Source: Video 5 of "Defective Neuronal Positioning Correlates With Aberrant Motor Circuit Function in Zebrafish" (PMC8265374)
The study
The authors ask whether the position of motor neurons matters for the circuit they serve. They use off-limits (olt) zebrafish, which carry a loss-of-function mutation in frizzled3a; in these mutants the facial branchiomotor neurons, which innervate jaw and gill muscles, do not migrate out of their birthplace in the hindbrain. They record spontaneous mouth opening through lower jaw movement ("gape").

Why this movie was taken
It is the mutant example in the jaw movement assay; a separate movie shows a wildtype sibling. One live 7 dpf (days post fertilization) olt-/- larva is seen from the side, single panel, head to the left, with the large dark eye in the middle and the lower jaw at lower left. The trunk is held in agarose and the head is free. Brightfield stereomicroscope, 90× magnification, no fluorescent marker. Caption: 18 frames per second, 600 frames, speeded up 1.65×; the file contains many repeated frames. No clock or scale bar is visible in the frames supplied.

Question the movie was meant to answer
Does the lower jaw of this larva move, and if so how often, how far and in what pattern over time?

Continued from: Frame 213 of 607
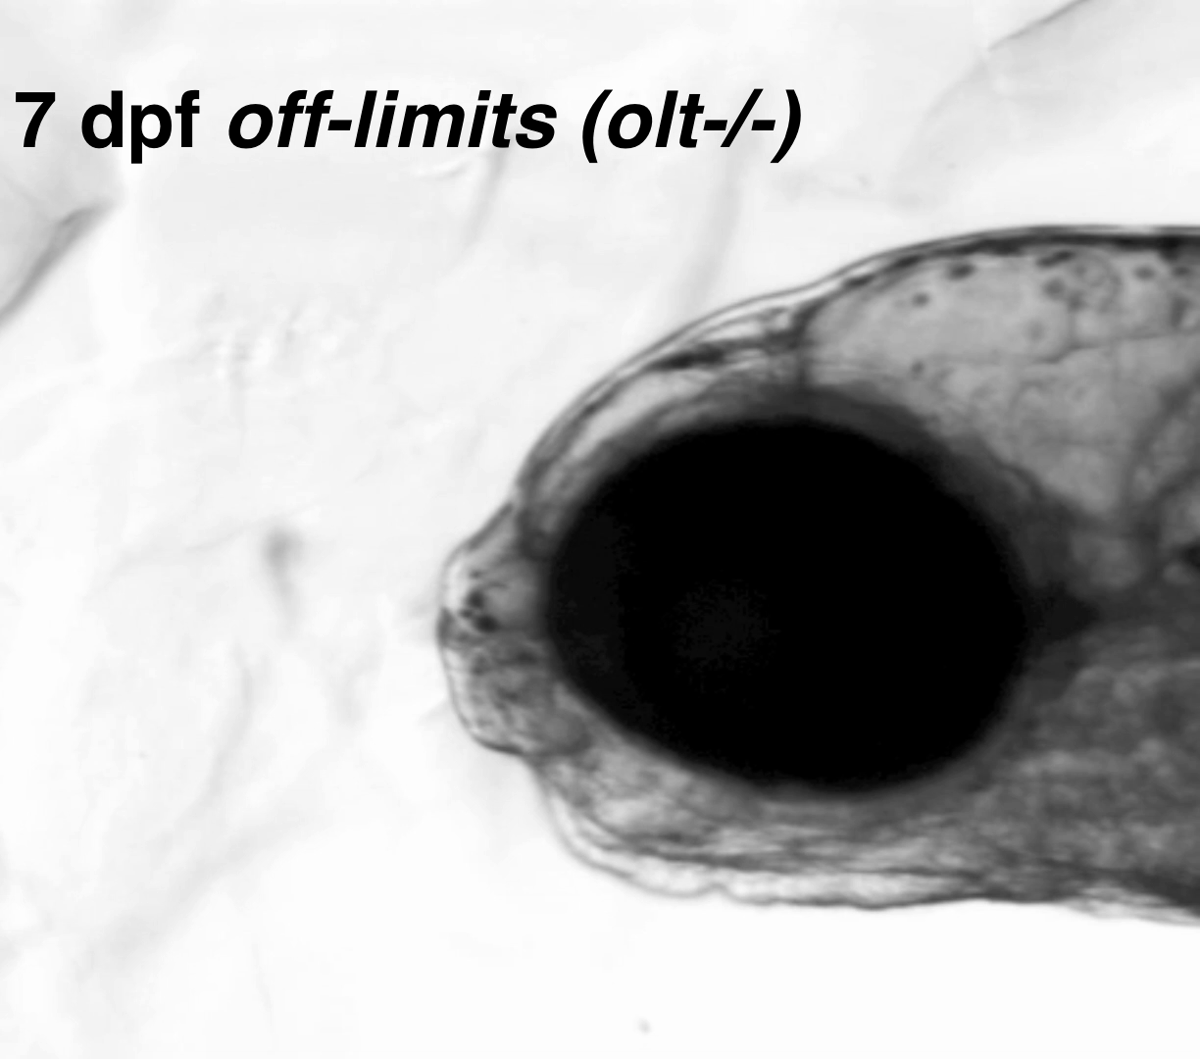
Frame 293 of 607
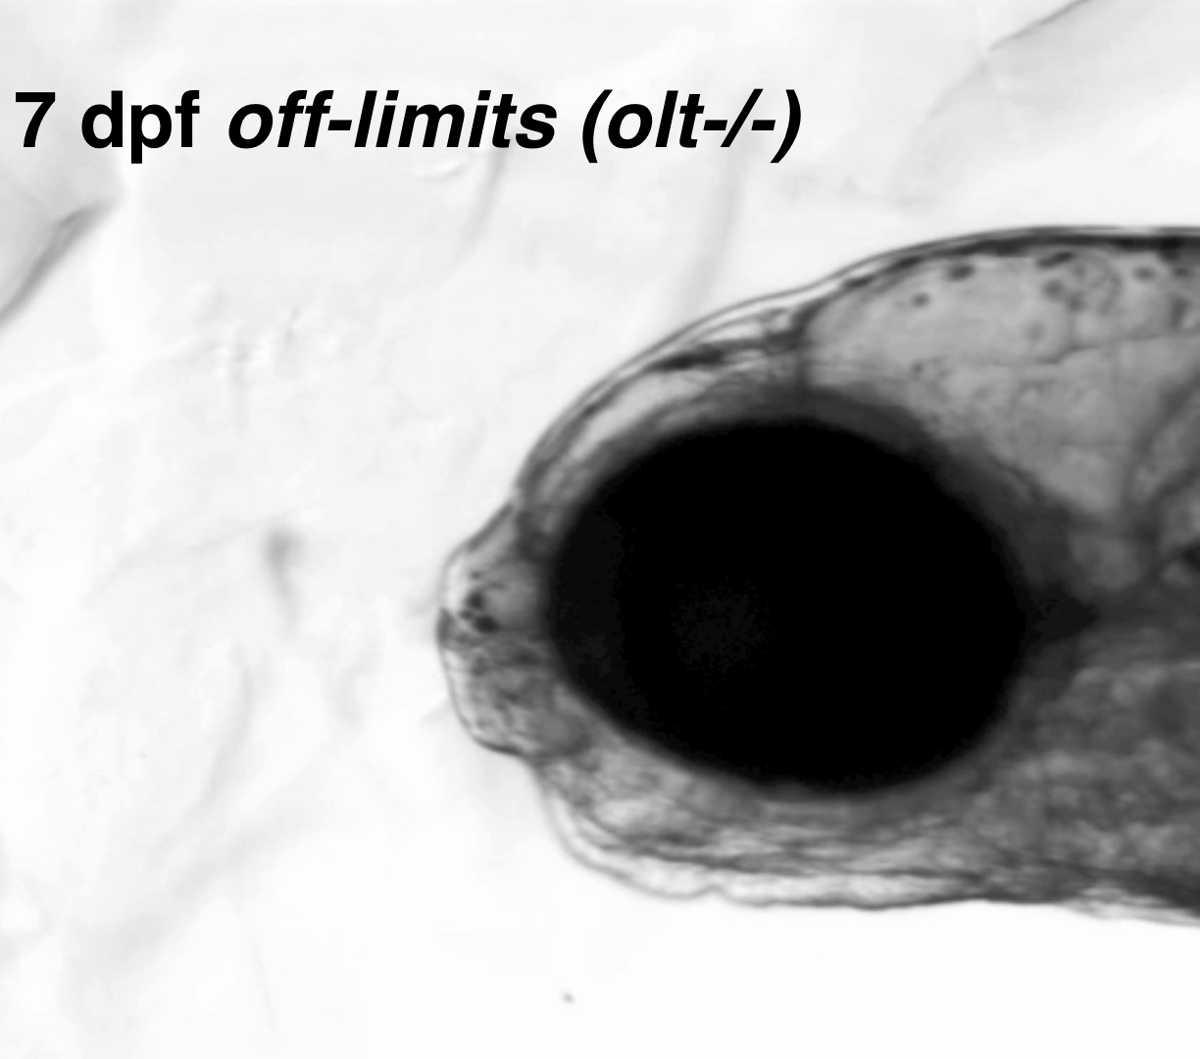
The larva makes another brief hyoid stroke after more than two seconds of rest. The throat floor lifts beneath the eye over two exposures by about 4% of the eye's length, then drops most of the way back in one step of about a third of a second. The eye and snout stay still, so the head is not tilting, and the jaw dips only a trace.

A speck in the water below the throat, otherwise drifting slowly, jumps forward and up toward the head in both exposures of the lift. Water near the head therefore probably moved with the stroke, either drawn toward a mouth that opened between exposures or following the rising floor. The protractor hyoideus and hyohyoideus probably shorten here, so the misplaced facial neurons may still be active, though other muscles could contribute.

The floor falls much faster than after the previous stroke, so slow sinking is not a consistent feature. This stroke stands alone, with no sustained bout around it.

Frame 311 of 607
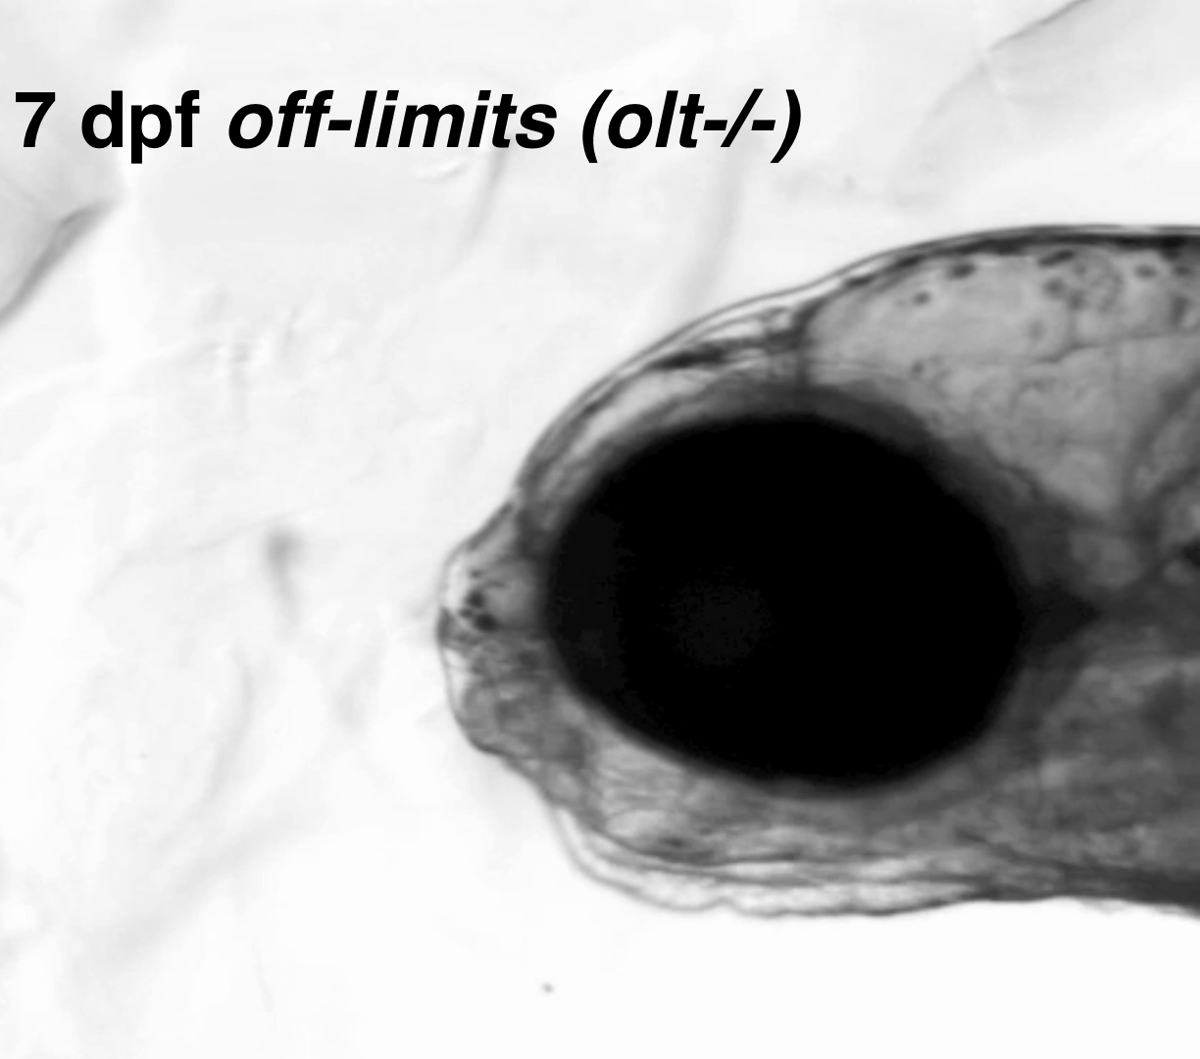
The larva rests for about 0.8 seconds, then opens its mouth slightly while its hyoid moves back and down. From one exposure to the next the throat floor shifts backward and sinks by 1 to 2% of the eye's length below its resting level. Its front edge draws away from the jaw tip, and the jaw's underside becomes more sloping. The jaw drops by roughly a fifth of its excursion in the earlier gape, leaving a narrow pale slot below the snout. The striated tissue beneath the eye looks drawn out, while the eye and snout stay still.

A backward and downward pull fits the sternohyoideus, which depresses the hyoid and helps open the mouth (PMC2270811) and whose hypobranchial supply does not depend on the facial neurons. A single exposure cannot tell whether this is a small gape or a larger one caught while opening or closing. The speck below the throat again jumps forward and up, so water moved. Because the same jump now comes with a lowered floor, it cannot by itself show which way the floor moved. One full gape and this partial opening have been seen so far.

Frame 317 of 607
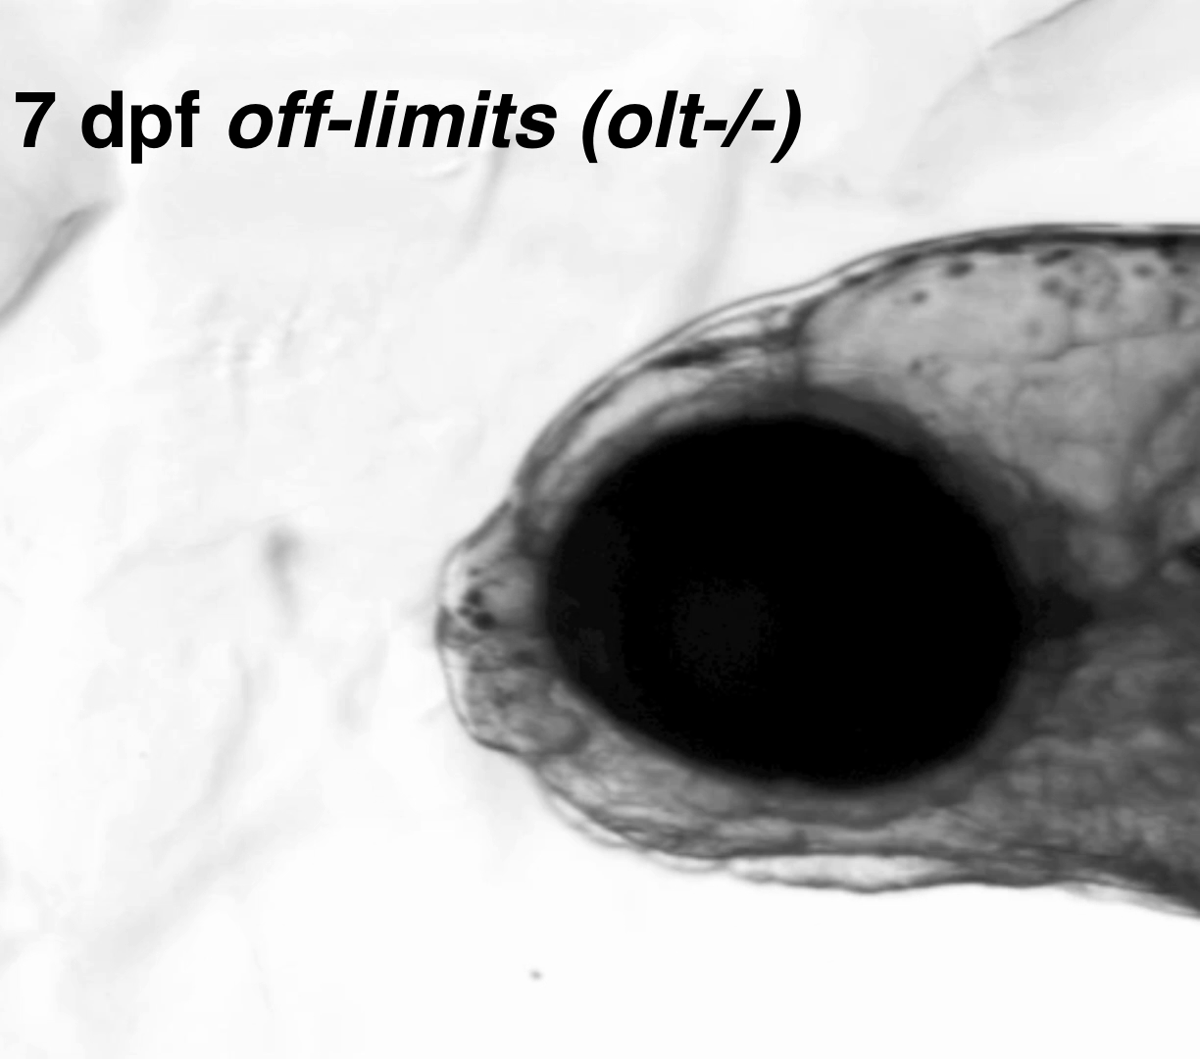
The larva now shuts its mouth and lifts its hyoid floor, completing a down-then-up stroke. In one step of about a third of a second the floor rises by some 6% of the eye's length, well above its resting level, as the jaw returns to its closed position. The throat bulge behind the jaw flattens and the striated tissue beneath the eye packs together. The eye hardly shifts, so head tilt explains little of it.

In fishes generally, raising the floor behind a closing mouth pushes water back through the gills, so this is probably the compressive half of a pump stroke. The protractor hyoideus and hyohyoideus could drive it, implying output from the misplaced facial neurons, though the protractor's trigeminal part could suffice. Recoil alone is unlikely, because the floor overshoots its low resting position. The speck again moves forward and up, now as the floor rises and the mouth shuts, so such motion need not mean water entering the mouth.

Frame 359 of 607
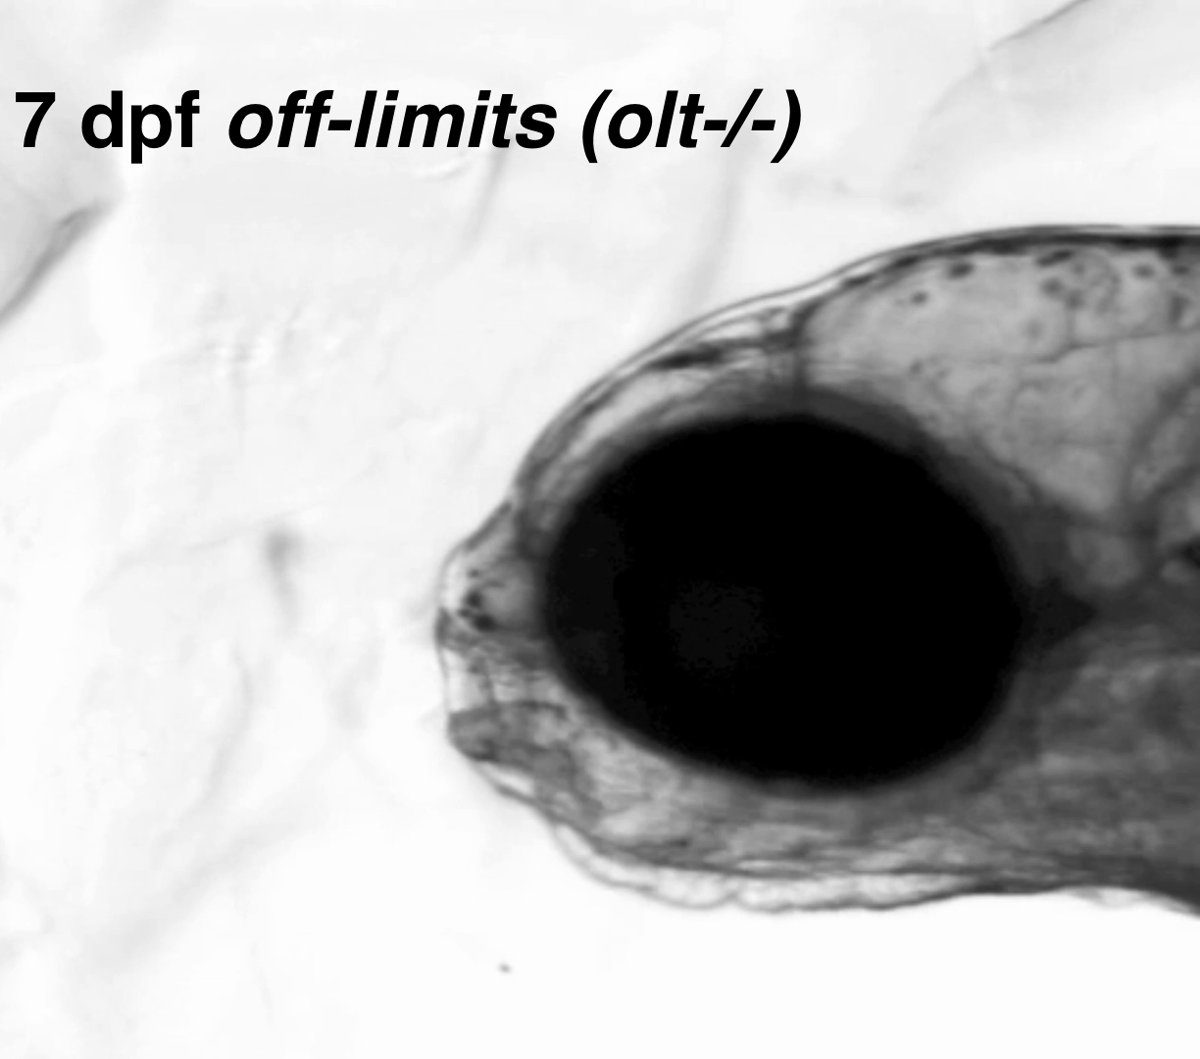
The larva relaxes its hyoid lift and then gapes fully for the second time. The throat floor peaks one exposure after the mouth shut, then sinks steadily over about a second and rests low and rounded for about 0.7 seconds. The jaw next swings open between two exposures a third of a second apart. Its underside drops by about 6% of the eye's length, stretching thin, pale tissue between snout and jaw while the eye and snout stay still.

The steady descent suggests slow relaxation of the hyoid muscles with elastic return. As the jaw opens, the front of the floor descends by a further 2% of the eye's length, more than in the first gape. Pull by the protractor hyoideus probably combines with some sternohyoideus pull here; the misplaced facial neurons' share remains unresolved. The speck's forward and upward step is only a little larger than its drift, so suction is weakly supported. The two full gapes lie between 12 and 13 seconds apart, with the partial opening about 2.7 seconds before the second; briefer ones could have been missed.

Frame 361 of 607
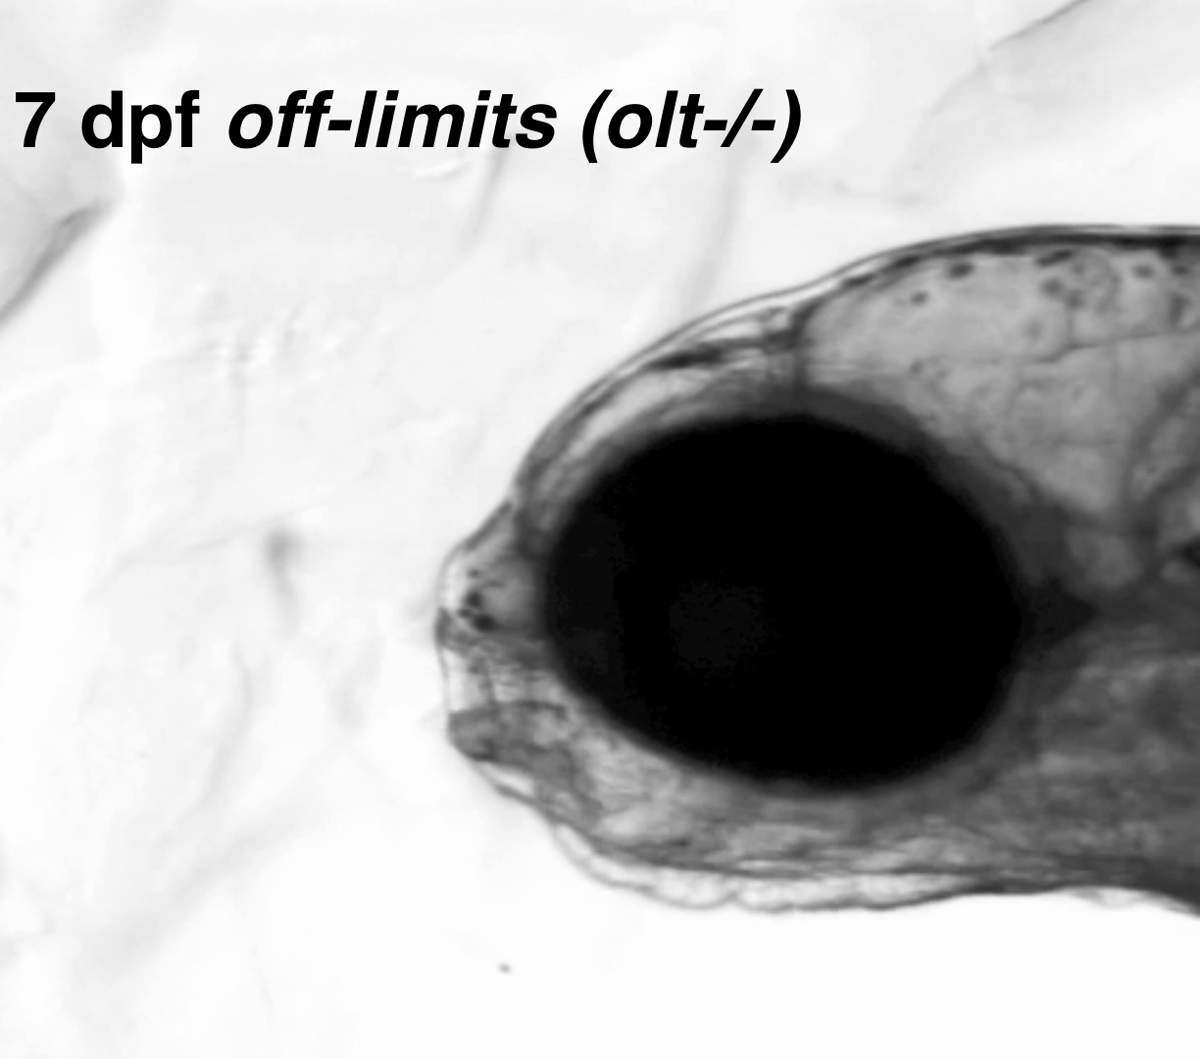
The larva's open mouth looks the same because this is the same exposure shown again: the jaw, the stretched tissue, the hyoid floor and even the drifting speck are unmoved. The interval therefore adds no new movement. It cannot show whether the opening muscles hold the jaw down at the turning point of the gape, nor how long the misplaced facial neurons, or any other motor pool, keep firing.

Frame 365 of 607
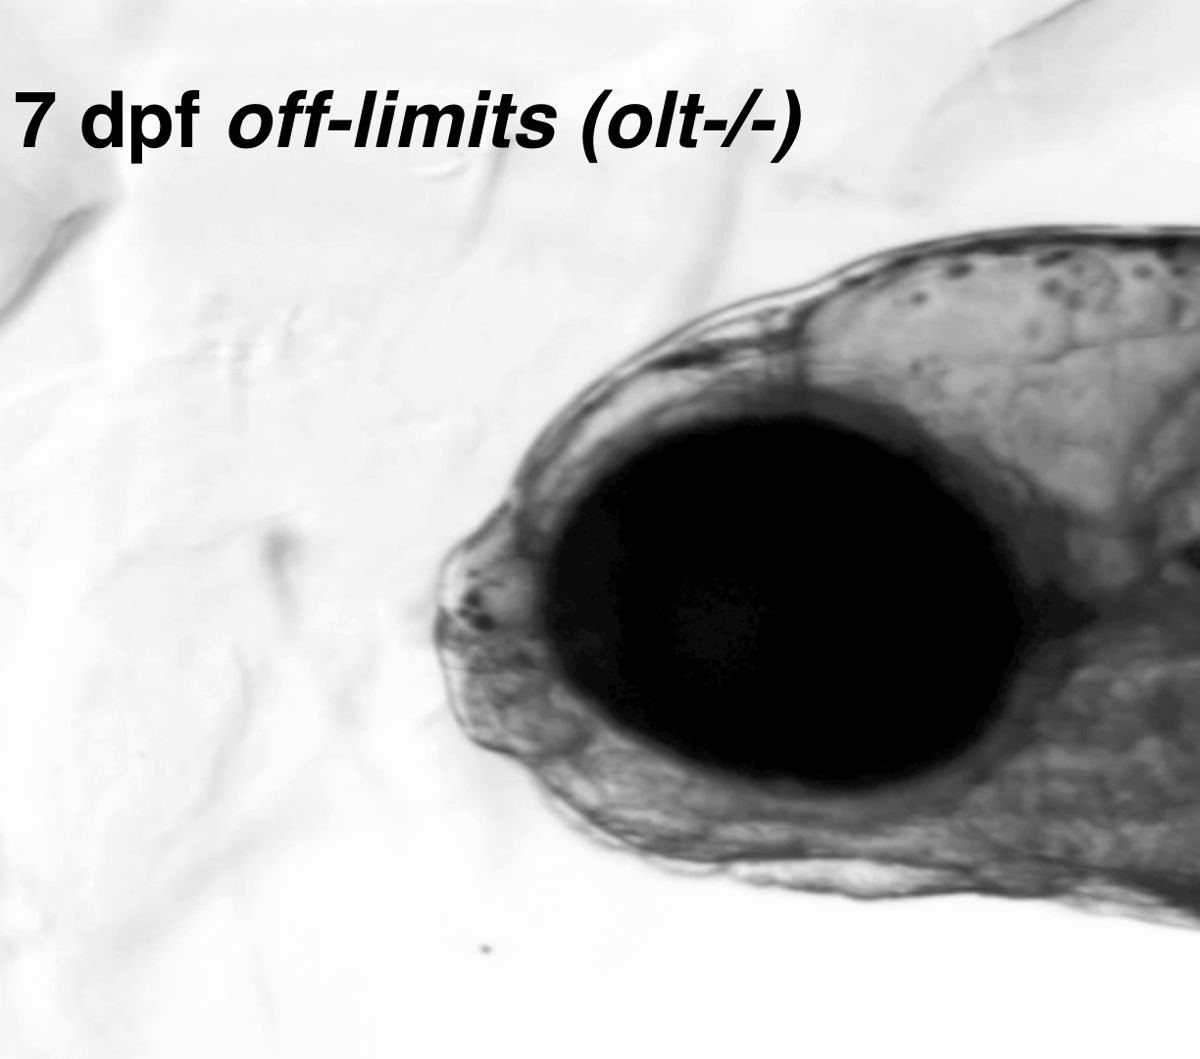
The larva shuts its mouth, completing the second full gape, and lifts its hyoid floor sharply as the jaw closes. In the next exposure, about a third of a second later, the jaw tip is back at the snout and the stretched tissue has folded away. The trigeminal-driven adductors probably power this swing, helped by elastic recoil. The eye and snout stay still.

The front of the throat floor rises by about 6% of the eye's length, to well above its resting level, and its bulge flattens. The tissue behind the eye, which had been drawn up and back while the mouth was open, drops toward its resting level. This looks like release of a backward hyoid pull, perhaps by the sternohyoideus, with contraction of the hyoid elevators. The protractor hyoideus and hyohyoideus could make the lift, partly under the misplaced facial neurons. The sequence repeats the one at frames 311 to 317, a depressed floor with an opened mouth followed by a strong lift, so that event was probably a gape too. The speck again jumps forward and up, so water moves near the head during the closing lift.

